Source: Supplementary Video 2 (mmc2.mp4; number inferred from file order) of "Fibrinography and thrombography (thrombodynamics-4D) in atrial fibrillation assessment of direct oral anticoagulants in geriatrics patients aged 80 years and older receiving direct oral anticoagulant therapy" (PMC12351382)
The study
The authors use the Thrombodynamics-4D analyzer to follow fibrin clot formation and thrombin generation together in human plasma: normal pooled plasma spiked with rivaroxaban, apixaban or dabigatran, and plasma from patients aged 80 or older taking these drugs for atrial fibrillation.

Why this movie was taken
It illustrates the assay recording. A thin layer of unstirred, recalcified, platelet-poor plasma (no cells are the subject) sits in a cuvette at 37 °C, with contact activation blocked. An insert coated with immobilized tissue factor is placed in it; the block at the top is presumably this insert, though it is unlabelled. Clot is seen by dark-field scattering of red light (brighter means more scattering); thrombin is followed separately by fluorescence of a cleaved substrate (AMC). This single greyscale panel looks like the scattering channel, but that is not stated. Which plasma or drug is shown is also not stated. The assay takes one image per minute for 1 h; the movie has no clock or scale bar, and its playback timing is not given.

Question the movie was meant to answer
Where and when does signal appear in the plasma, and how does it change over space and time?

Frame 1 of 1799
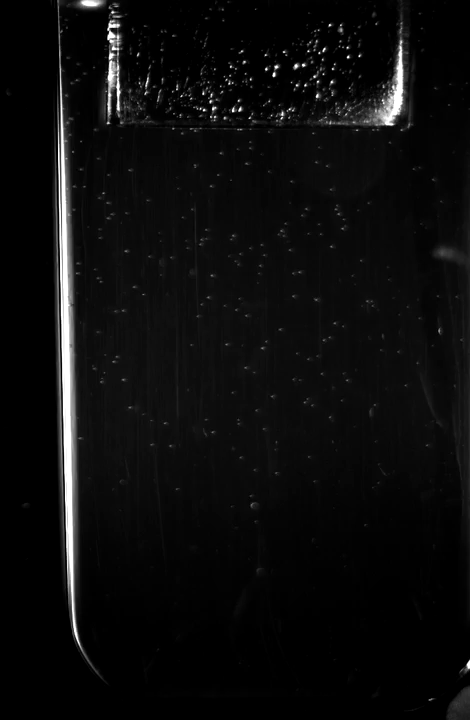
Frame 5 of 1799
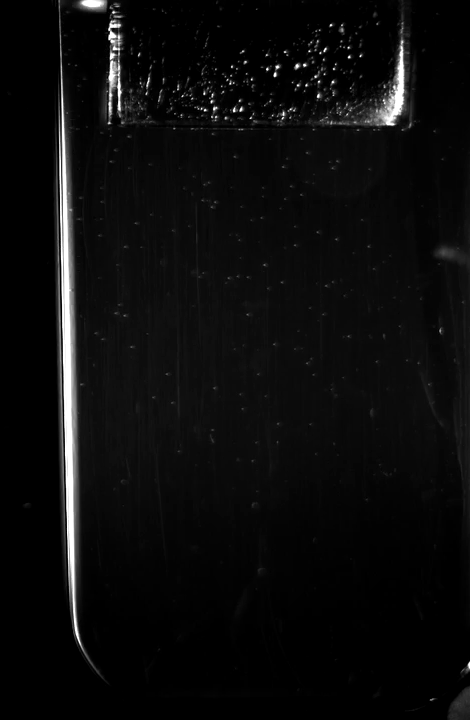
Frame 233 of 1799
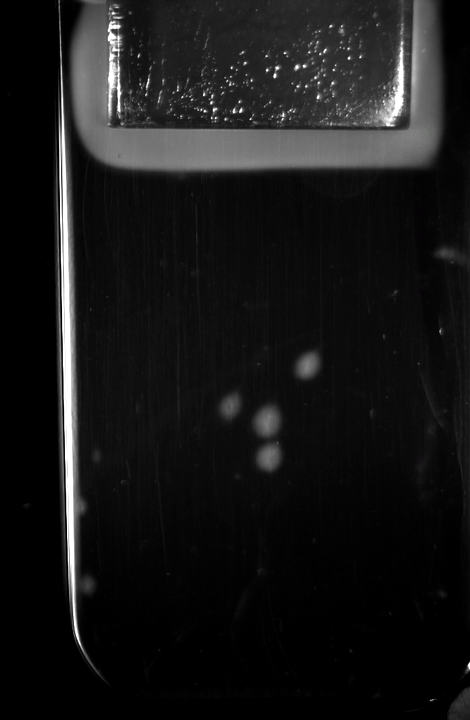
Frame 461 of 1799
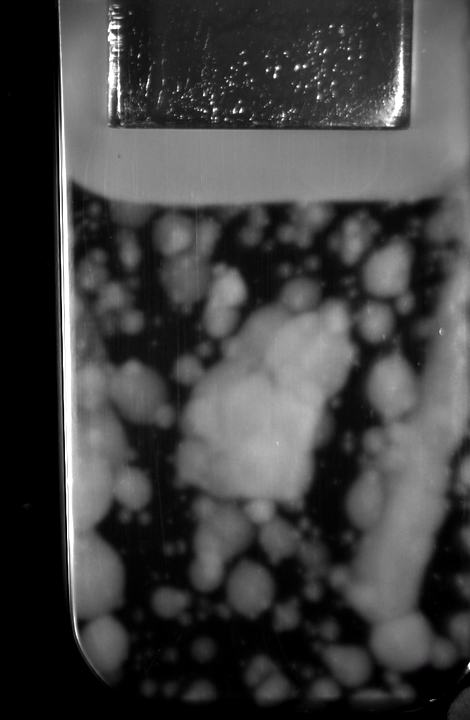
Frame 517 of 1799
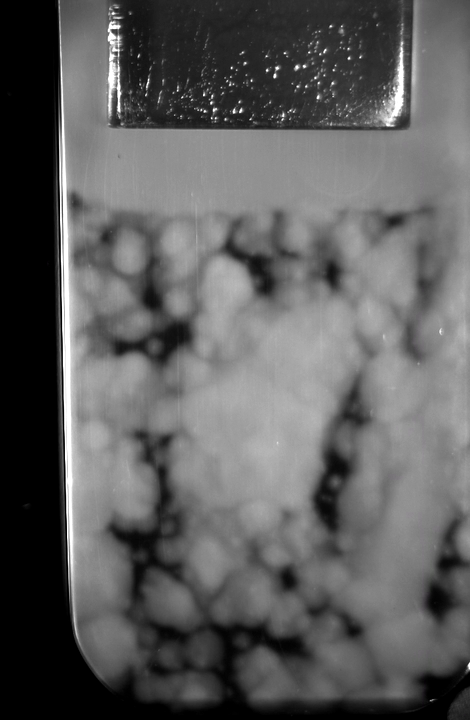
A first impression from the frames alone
Spontaneous clots, not the tissue factor front, gel most of the plasma. Seen: the front from the insert lays down only the smooth layer nearest the insert, and by frame 461 the plasma beyond is already crowded with independent clots that merge and close by about frame 625. Established: in this type of assay spontaneous clots are read as a procoagulant state caused by circulating active factors or microparticles. Inference: if this sample does contain an anticoagulant, front speed alone would understate its remaining clotting potential, because the front looks unremarkable while the bulk ignites. The plasma and drug are not stated, so this is a reason to look up the sample, not a drug effect.

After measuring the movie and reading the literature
Scattered spontaneous clots gel most of the plasma
In one plasma sample from a patient on rivaroxaban, clots that started on their own across the chamber solidified about five sixths of it before the clot growing from the tissue-factor insert could spread, a known feature of this test that the paper itself scores and discusses.

What cannot be settled comes first. The cause of the distant clots needs an uncoated insert, factor inhibitors or centrifuged plasma, and none of these is in the files. One test also went partly against a purely bulk origin: in this cuvette 9 of the 16 earliest clots lie near a side edge, where 3.6 were expected (uncorrected). The other two movies do not show this, nor do main's 105 later clots. Surface contact may therefore have helped here.

The observation itself holds. A smooth clot leaves the insert within about 0.7 min and advances steadily, but separate clots beyond it occupy 5% of the layer by 9.9 min and 59% by 16 min. When 98% is clotted, at 17.5-18.4 min, the front extrapolates to only 16-17% of the depth, so about five sixths was gelled by distal clots. Times assume 60 min per file; area shares do not.

All three movies show it. The other two reach 5% at about 33 min, with 54 and 36 centres against 121. The initial front differs by 7-12% and by 19-25% at 8-10 min, in the same direction as ignition but far less than its 3.3-fold. Distal clots spread at 0.85, 0.98 and 1.04 of front speed in the same windows (n = 24, 19, 12); in main most are slower than the front (17 of 24). The difference is mainly earlier and more frequent ignition. The reader's point that the front alone misses this is fair for this one run.

Shed tissue factor is unlikely but not excluded: no early clot of 16 in main lies within 160 px of the insert, where 3.4 were expected, and timing does not depend on distance. Published inhibitor experiments point to factors IXa/XIa with vesicles in 8 of 8 plasmas tested, and tissue factor in few. For this sample that is inference, and handling may contribute.

The sample is one 85-year-old man on rivaroxaban at 197, 127 or 20 ng/mL; which file is which is not stated. A drug effect cannot be claimed, and the cohort shows none on ignition time.

The authors define this time, plot it, find it in 94% of samples at a median of 18 min and list it as a limitation. Untreated elderly plasma shows it at 14 min. Earlier work on this assay already separates ignition from spread. Real, measured, already known: a low score.

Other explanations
1. Incomplete contact block at surfaces (20% as main cause, 45% as contributor in this cuvette). For: 9 of 16 nuclei before Tsp in main near side edges (3.6 expected, p 0.003 uncorrected), 27 of 121 overall (20.4 expected, p 0.07), and an elongated streak near the right edge. Against: 0 of 2 other movies show it; main's nuclei after Tsp do not (18 of 105, 16.7 expected); the first 4 centres are interior; chamber width did not change onset in 3 published plasmas. The flat faces in front of and behind the layer cannot be tested in this view.
2. Tissue factor shed from the insert (8%). Against: 0 of 16 early nuclei within 160 px in main, no depth gradient. For: particles drift in frame 1, and mixing on insertion could spread material evenly. No uncoated control, so not excluded.
3. Visible debris as seeds (under 5%). Speck contrast 0.66 at nuclei, 0.67 at random sites; first-frame particles at 7.4% against 8.7%. In mmc1 and mmc3 the results are mixed: first-frame particles 7.4% against 3.5% in mmc1, specks 1.27 against 0.93 in mmc3; small and untested.
4. Differences in blood draw, spin or freeze-thaw between tubes (plausible, 35%, overlaps the main explanation). Plasma was spun twice at 2000 g and frozen; authors propose fresh or high-speed-spun plasma as remedies. Untested.
5. Lower rivaroxaban in this sample (50% as contributor). For: shortest lag, fastest front. Against: no cohort relation between Tsp and rivaroxaban level; in file order mmc2 would be 127 ng/mL.
6. Imaging artefact (under 1%): continuous growth, brightness equal to front clot, no saturation.

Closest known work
Nearest: PMC3909194 (Lipets 2014, opened in passages). Same assay and isolated-centre pattern in patient plasmas; inhibitor tests; chamber-width test of wall contact; spontaneous clots go with higher stationary front rate, as main's faster front does. Differs: no DOAC time series in passages read.
PMC7259734 (2020, opened in passages): defines Tsp, counts centres, compares centre growth with front rate, and treats activation and propagation as separate readouts, which is the reader's point in general form. Differs: vesicles added to normal plasma.
PMC12758956 (2025, opened in part): Thrombodynamics-4D under nadroparin, dabigatran, rivaroxaban; spontaneous clots fall at nadroparin peak and rise again at trough. Differs: orthopaedic patients.
PMC12351382 (source, opened).
PMC11943368, PMC10237390, PMC7764115, PMC6532853: seen in search only.
Left as new: only numbers for one sample (area share, nucleus counts, positions).

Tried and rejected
My earlier statement that nuclei show no wall enrichment is withdrawn: it pooled all 121; the early 16 in main do show it. My earlier growth rates came from few usable area-based radii and are replaced by 12-ray tracking. First front tracker failed on mmc3's scratch, replaced in a check. Two scripts failed for import or syntax errors. Playback clock from frame periodicity: suggestive only. Assigning drug levels to files: lag order (mmc1 longest, mmc2 shortest) suggests mmc2 is trough, file order suggests 127 ng/mL; unresolved. In mmc1 later nuclei arise closer to the insert (rho -0.41, p 0.002), opposite to shed activator spreading outward; not seen in the other two.

